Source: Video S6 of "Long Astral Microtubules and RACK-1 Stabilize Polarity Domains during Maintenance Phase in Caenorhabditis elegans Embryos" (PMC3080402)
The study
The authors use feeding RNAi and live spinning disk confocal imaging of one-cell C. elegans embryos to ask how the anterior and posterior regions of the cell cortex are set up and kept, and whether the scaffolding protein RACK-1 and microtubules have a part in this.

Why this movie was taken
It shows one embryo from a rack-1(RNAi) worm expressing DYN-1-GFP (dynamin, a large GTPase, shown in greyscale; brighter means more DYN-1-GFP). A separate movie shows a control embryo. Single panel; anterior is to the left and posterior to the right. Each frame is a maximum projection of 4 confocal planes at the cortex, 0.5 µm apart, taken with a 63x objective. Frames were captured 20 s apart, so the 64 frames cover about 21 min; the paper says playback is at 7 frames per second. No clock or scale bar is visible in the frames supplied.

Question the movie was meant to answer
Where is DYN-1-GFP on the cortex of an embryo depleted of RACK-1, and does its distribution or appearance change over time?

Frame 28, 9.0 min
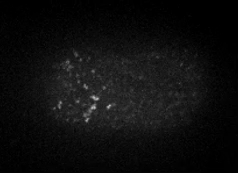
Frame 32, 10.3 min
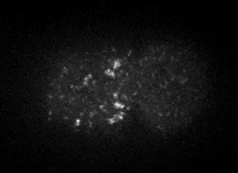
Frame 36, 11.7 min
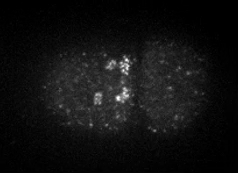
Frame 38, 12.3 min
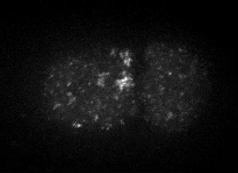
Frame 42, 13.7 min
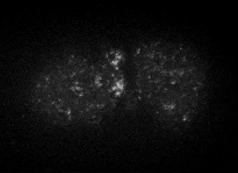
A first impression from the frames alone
Large DYN-1 clusters gather and stay on only the AB side of the furrow. Frames show anterior clusters moving posteriorly in order, brightening, and stopping just ahead of the furrow as two large patches by 11.3 min. The P1 side of the cleft has only small faint foci. Flow toward the contractile ring is established and could pack them. Brightening during travel suggests recruitment or compaction as well, which is inference. One-sided storage would hand most clustered endocytic machinery to AB.

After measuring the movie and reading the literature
Dynamin clumps pile up in front of furrow
In one dividing worm embryo depleted of RACK-1, large clumps of the membrane protein dynamin that were already in the front half moved to the front side of the cleavage furrow and stayed there for about four minutes, until the furrow closed up and the clumps spread to the back half.

The tests that would decide the cause cannot be run: there is no myosin marker, no myosin perturbation, no second depleted DYN-1 embryo and no deeper optical section. What follows rests on one depleted and one control embryo.

What is seen. In the depleted embryo, large DYN-1-GFP clusters in the anterior half move towards the furrow between about 9 and 12 min and form two patches in front of it. Seven of eight tracks of the largest clusters move posteriorly and none anteriorly. The share of anterior focus signal next to the furrow rises from 0.10 to 0.77, and at frame 36 it is about thirty times the posterior value. The detector does find posterior foci later, so it is not blind there.

What limits it. Smaller foci show no net direction (6 of 15 posterior, 4 of 15 anterior), and large clusters already drifted posteriorly before furrowing. The clusters come into view when the cortex seems to turn at frames 25-27, as described for loaded embryos; whether this embryo was compressed is unknown. They also do not stay: from about frame 45 the cleft closes and foci cover the posterior half. The paper uses this movie for Fig. 3H and reports posterior spread after furrow regression. 'Storage in AB' is therefore unsupported here.

Brightening is partly global, because diffuse posterior signal rises too. After normalisation one trackable group still gains 1.2-1.6 times in integrated signal and 1.3-1.7 times in density. Compaction and recruitment cannot be separated.

The control is weaker evidence than it looks. By eye, anterior clusters reach the furrow and disperse, and three of four large-cluster tracks agree, but four of nine do with a looser setting, and the near-furrow share was already high before furrowing. Posterior foci are nearly absent throughout. I would not claim that RACK-1 loss causes the gathering.

The most likely explanation, an inference, is that furrow-directed cortical flow carries foci that polarity had already placed anteriorly. Published maps show cortex entering the ring from both sides, more from the posterior, so the asymmetry is better explained by where the foci were. The source paper itself cites myosin flow repositioning PAR domains at the furrow.

The nearest paper is the source: Fig. 3G shows the clumps in place and the text reports larger clumps. What is left is their travel and timing, a modest new case of known behaviour.

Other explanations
1. Local DYN-1 recruitment adds to the patches (about 45% as a contributor, 15% as the main cause). For: lower group gains 1.19-1.56x after normalisation; total normalised anterior foci rise 815 to 1,345, frames 28-32. Against: the upper group coming into view inflates the total; entry of neighbouring foci into hand-placed boxes is not excluded. Untested.
2. Rotation or focus creates the whole appearance (about 8%). For: a new cortical face appears at frames 25-27 and brightness rises globally. Against: 7 of 8 large-cluster tracks move posterior afterwards, and the A/P contrast far exceeds the global change.
3. Equal patches on the P1 side at other depths (about 7%). Not testable with a 1.5 µm stack.
4. Anchoring or a barrier on the anterior side of the furrow. Patches stop about 12 px ahead of the cleft, but the cleft wall leaves the stack, so stopping and leaving view cannot be separated. Cannot tell.

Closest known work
Nearest: PMC3080402 (source, opened): same embryo; anterior clumps at the furrow, larger clumps after RACK-1 loss, spread after regression. Left as new: the clusters' movement to the furrow, its timing and the amount gathered.
PMC6063732 (opened, passages): myosin puncta and cortex flow into the ring and are compressed. Same likely mechanism, different marker.
PMC6803361 (opened, passages): furrow-directed flow and load-induced rotation of the cortex at cytokinesis; fits the y shifts here. Myosin/actin, not dynamin.
PMC9799973 (opened, passages): cortical flow and anterior ECT-2 asymmetry in cytokinesis; different protein.
PMC3335856 (opened, passages): RAB-5, DYN-1, clathrin and PAR-6 in polarity maintenance; passages read do not describe dynamin at the furrow.
PMC7546906 (search abstract only): equatorial myosin and plastin compact actin bundles.

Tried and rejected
- My first claim that brightening is compaction alone: weakened after a check (integrated signal rises 1.19-1.56x across thresholds and references).
- Tracks of many small foci as evidence for flow: no net direction at 16 per frame (p = 0.265), control p = 0.40 at 12 and 0.305 at 16. The 8- and 12-per-frame p values are uncorrected for trying three settings.
- Cross-correlation at frames 23-26 gave boundary-limited or low matches; not used for speed.
- Furrow position from mean-profile minimum unreliable outside about frames 32-45; a fixed x was used.
- Upper-group intensity as recruitment: rejected, follows entry and exit at the edge.
- PAR-6-GFP movies as passive-cargo test: too faint at cytokinesis.
- Searches for one-sided dynamin at this furrow found nothing closer.

